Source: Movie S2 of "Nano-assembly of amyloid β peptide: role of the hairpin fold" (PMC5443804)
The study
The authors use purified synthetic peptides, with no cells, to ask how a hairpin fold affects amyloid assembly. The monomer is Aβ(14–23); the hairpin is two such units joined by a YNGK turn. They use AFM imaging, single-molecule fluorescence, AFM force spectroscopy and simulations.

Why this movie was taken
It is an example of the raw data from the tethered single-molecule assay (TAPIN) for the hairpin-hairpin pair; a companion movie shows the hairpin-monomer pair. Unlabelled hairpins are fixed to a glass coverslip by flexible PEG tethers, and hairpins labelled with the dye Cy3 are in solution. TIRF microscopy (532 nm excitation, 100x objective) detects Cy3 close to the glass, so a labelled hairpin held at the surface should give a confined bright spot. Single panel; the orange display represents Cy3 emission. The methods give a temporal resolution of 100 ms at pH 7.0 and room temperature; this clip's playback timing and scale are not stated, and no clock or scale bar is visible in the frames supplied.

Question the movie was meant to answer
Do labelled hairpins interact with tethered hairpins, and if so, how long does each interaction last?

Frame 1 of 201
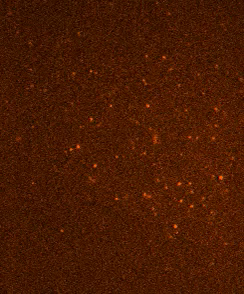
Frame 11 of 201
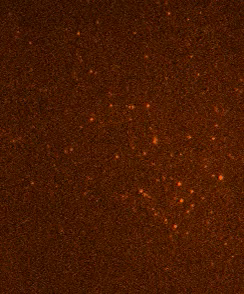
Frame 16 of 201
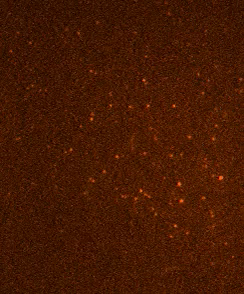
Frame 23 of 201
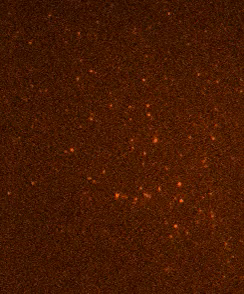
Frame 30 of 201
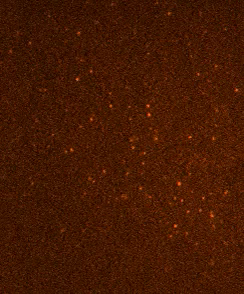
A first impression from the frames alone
A Cy3 patch too long to be one peptide on one PEG tether. Seen in frames: the patch appears as a strip roughly two to three compact-spot widths long (35, 75, 81, 132, 155). At other times it is a single compact peak (23, 54, 86, 169) or nearly dark (89, 201), always in the same place and along the same axis. Established knowledge: compact spots are about diffraction-limited, and a flexible PEG tether reaches only tens of nanometres, so one tethered hairpin cannot draw a resolved strip. Inference: the patch needs several capture sites in a line, or a larger object such as a short unlabelled protofibril or surface aggregate that repeatedly binds labelled hairpins along its length. The second case would be assembly beyond a dimer, which the assay is designed to avoid. Mobile peptide on a surface defect is the main rival.

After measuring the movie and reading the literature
Fixed flickering strip, perhaps a sticky patch
One fixed glowing strip in this amyloid-peptide movie is real and about three spots long, too large for a single tethered molecule, and its parts brighten together more than separate binding sites usually would, which leans towards a few loosely held peptides on a sticky piece of surface, but the cause was not tested and a small aggregate cannot be excluded.

First, what is missing: there is no movie without tethers or without peptide, no AFM of the same place and no resolved track, so the cause of this object is untested. What follows concerns one object.

The object is real. It stays in place for all 201 frames, is about three spot widths long, and is not ordinary noise, drift or smear. The first reader was right that one molecule on one PEG tether cannot draw it. Some details were wrong: it was never dark (201 of 201 frames above blank), its 'compact' frames are still broader than ordinary spots (96 strip peaks against 2182 spot peaks), and its upper end is three ordinary separate sites.

The localisation map the reader asked for, made at video resolution, spreads the body continuously over about eight pixels. That rules out the stated refutation of two tight points, and three points too, but not six or more sites.

Timing gives a lean rather than proof. Parts of the strip four to eight pixels apart rise and fall together. None of 240 strips assembled from real isolated spots did so as strongly at four or six pixels. A noise-corrected repeat was weaker: 7, 4 and 9 of 240 reached the strip at four, six and eight pixels. A scan of the whole field found similar co-variation elsewhere in this movie and in the hairpin-monomer movie, often from a few bright steps but not always; removing the 20 most influential frames also cut the strip's own value from 0.45 to 0.24. Its speed is within the range of other sites. What remains particular is the combination of elongated body, light that never goes out, and co-variation.

A few weakly held hairpins moving along a sticky patch fit the spread of light and the balance of fluctuation modes. This was the reader's named rival, and I put it at about 0.45. An unlabelled aggregate or fibrous debris, the reader's preference, is about 0.25: the paper saw only globules from hairpin alone, but peptide sliding on an aggregate would look the same. A dense group of ordinary sites or a loosely held labelled object share most of the rest.

The source paper does not report the strip in the passages, TAPIN figures and supplement read. Uneven PEG coating that admits adsorption is already known (PMC12933383); what is left is one example. It does not challenge the published lifetimes, whose selection of abrupt on-off spots would probably exclude it, and it is no direct evidence of assembly beyond dimers.

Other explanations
1. Unlabelled fibril, aggregate or fibrous debris repeatedly binding hairpin (first reader's preferred option): about 0.25. FOR: fixed axis, steady supply, continuous map. AGAINST: the paper found hairpin globules with 'no evidence of the formation of fibrils or protofibrils' at 100 uM for 3 days; tethers laid down at 50 pM; strip somewhat wide across (cross sigma 1.37 against 1.08-1.14 in the same fit). Peptide sliding on an aggregate fits the data as well as a bare patch does.

2. Dense chance group of ordinary tether sites: about 0.15, raised after a check. FOR: three such sites adjoin it; six sites would look continuous; a few noise-corrected surrogates match. AGAINST: 0 of 240 raw surrogates match; single-frame sy 2.45 against about 1.1-1.3 in surrogates.

3. Loosely held labelled object moving in the evanescent field: about 0.12. FOR: one dominant mode (1402 against 212). AGAINST: second mode exceeds the shuffled null (212 against 65); uniform flicker predicts a ratio near 0.01. Bending was not modelled.

4. Camera, optical or compression effect: about 0.03. AGAINST: round neighbours, local behaviour.

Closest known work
PMC12933383 (opened by keyword) is the nearest: PEG-SVA may coat unevenly and leave areas where sample adsorbs, and etching can scratch glass. Same proposed surface cause. Left as new: only the description of one elongated, fluctuating amyloid-peptide strip in this movie.
PMC5372363 (opened by keyword): same laboratory; Abeta(14-23) and others aggregate on surfaces at nanomolar concentration, by AFM on mica. No TIRF, no hairpin; slow growth.
PMC12723734 (opened by keyword): transient Nile blue binding maps curli fibrils by PAINT and SOFI. Dye rather than peptide.
PMC11079572 (search result only, not opened): simulated peptides diffuse along a fibril surface.
My searches found no report of this strip.

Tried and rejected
My earlier claim that co-variation occurs at only one place is withdrawn: the field-wide scan found comparable values elsewhere. The 0-of-240 surrogate result is partly helped by summed crop noise; the noise-corrected repeat gave 12, 7, 4 and 9 of 240 at 2, 4, 6 and 8 px. Localisation map rejects two or three sites but not six. First multi-emitter fit used too broad a spot and over-counted. No field-wide clustering excess at 5-8 px, though peak merging biases the 5-px test; in S1 at 12 px there was a mild excess, p 0.02. Unfiltered correlation is inflated by slow steps even for compact spots. First surrogate script failed. One S1 object's cross-width fit failed by including neighbours (4.16 px).

